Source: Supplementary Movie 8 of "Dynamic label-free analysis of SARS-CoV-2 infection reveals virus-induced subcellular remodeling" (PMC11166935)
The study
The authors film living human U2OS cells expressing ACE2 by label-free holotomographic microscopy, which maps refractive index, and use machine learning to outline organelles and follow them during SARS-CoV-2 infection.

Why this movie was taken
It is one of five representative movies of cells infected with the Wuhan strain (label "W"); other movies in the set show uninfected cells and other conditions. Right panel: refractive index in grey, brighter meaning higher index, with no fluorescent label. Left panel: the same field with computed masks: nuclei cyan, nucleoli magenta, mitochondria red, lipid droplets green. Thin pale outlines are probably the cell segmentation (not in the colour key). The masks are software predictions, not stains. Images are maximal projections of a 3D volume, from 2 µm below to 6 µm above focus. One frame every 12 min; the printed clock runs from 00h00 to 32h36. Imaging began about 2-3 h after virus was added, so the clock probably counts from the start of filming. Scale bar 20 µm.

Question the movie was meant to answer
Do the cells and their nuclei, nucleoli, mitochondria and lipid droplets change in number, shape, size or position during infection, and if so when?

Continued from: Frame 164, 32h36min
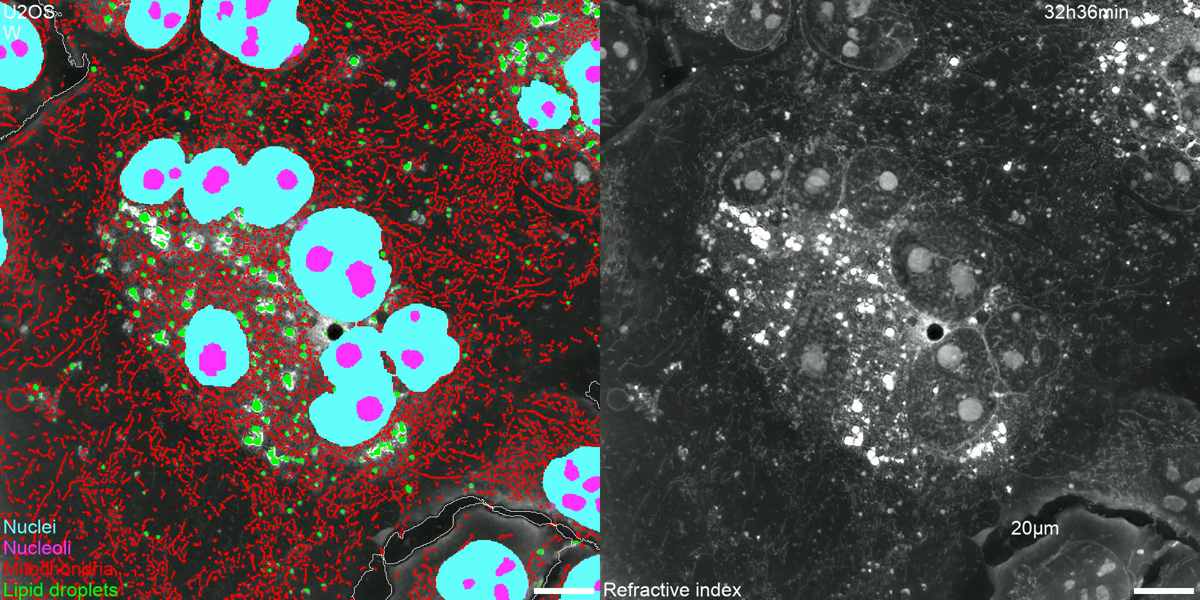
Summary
These ACE2-expressing cells start as separate, migrating cells and end largely as a multinucleate sheet. SARS-CoV-2 uses ACE2 to enter; in other work, spike on one cell fuses it with ACE2-bearing neighbours and leaves nuclei intact (PMC8384103). Cells keep dividing (03h36–05h24, 05h36–07h12, a slow division at 11h36–17h36, and probably another at 22h12–22h48), and mitochondria gather and spread again as cells move. Joining seems stepwise. A seam within the left-hand group disappears by 12h12; between 17h00 and 17h36 that group loses its borders with the lower-left cell and with the central binucleate cell. Their nuclei come together by 23h00. A recent daughter's raised margin vanishes at 23h36, and its sister's nucleus reaches the others by 25h36. By 28h the sheet closes its large gap. From 30h24 to 32h36 its nuclei move largely as one assembly around a bright hub, as clustered centrosomes and dynein could arrange, while keeping separate envelopes. Fusion is the likeliest explanation, though cytoplasmic mixing is not shown.

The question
Largely yes for change and timing; the cause is supported best for droplets. Total droplet area rises about fivefold (roughly 100 to 500 µm²), clearly from 16–18h, while nuclear area grows about 1.5-fold. It also rises about fivefold in a second Wuhan movie, but hardly changes in two uninfected movies despite multiplying nuclei, or in a Syncytin-1 syncytium movie. The study's supplement reports viral NSP3 and dsRNA in cells with large droplets, so infection is the likely cause, not cell fusion alone. No marker identifies infected cells in this movie itself. Nuclei collect within shared cytoplasm from about 12h; their number per sheet rises by joining, and merged masks are not nuclear fusion. Nucleoli in the sheet become rounder, ending mostly one or two per nucleus, while bordered cells keep four or five; roundness is flat in the uninfected movies, but the masks show no such rounding in the second Wuhan movie. Mitochondria redistribute repeatedly, with no lasting loss or proven fission.

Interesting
First, nuclei travel with a bright hub where cytoplasmic strands converge (30h24–32h36). Pooled centrosomes may organise the syncytium. The coordinated movement is clear, the mechanism only moderately likely. Labelling pericentrin and microtubules, then inhibiting dynein or depolymerising microtubules, would test it.

Second, nucleoli become rounder in a nucleus after its cell joins the sheet, and two touch and coalesce at 28h36–29h24 without losing area. A diffusible factor in shared cytoplasm might reduce ribosomal transcription. The shape change is fairly certain, its cause uncertain. Pre-rRNA labelling with a viral marker, compared with syncytia made by spike alone, would separate infection from fusion.

Third, low-index vacuoles recur beside nuclei and the hub, and can vanish within 12 minutes. They could be swollen endosomes or macropinosomes that empty or fuse. Their turnover is clear, their identity a guess; one large and two small ones already existed at 00h00, so infection need not cause them. Fluorescent dextran, Rab5 and LAMP1 labels, with uninfected controls, would identify them and their fate.

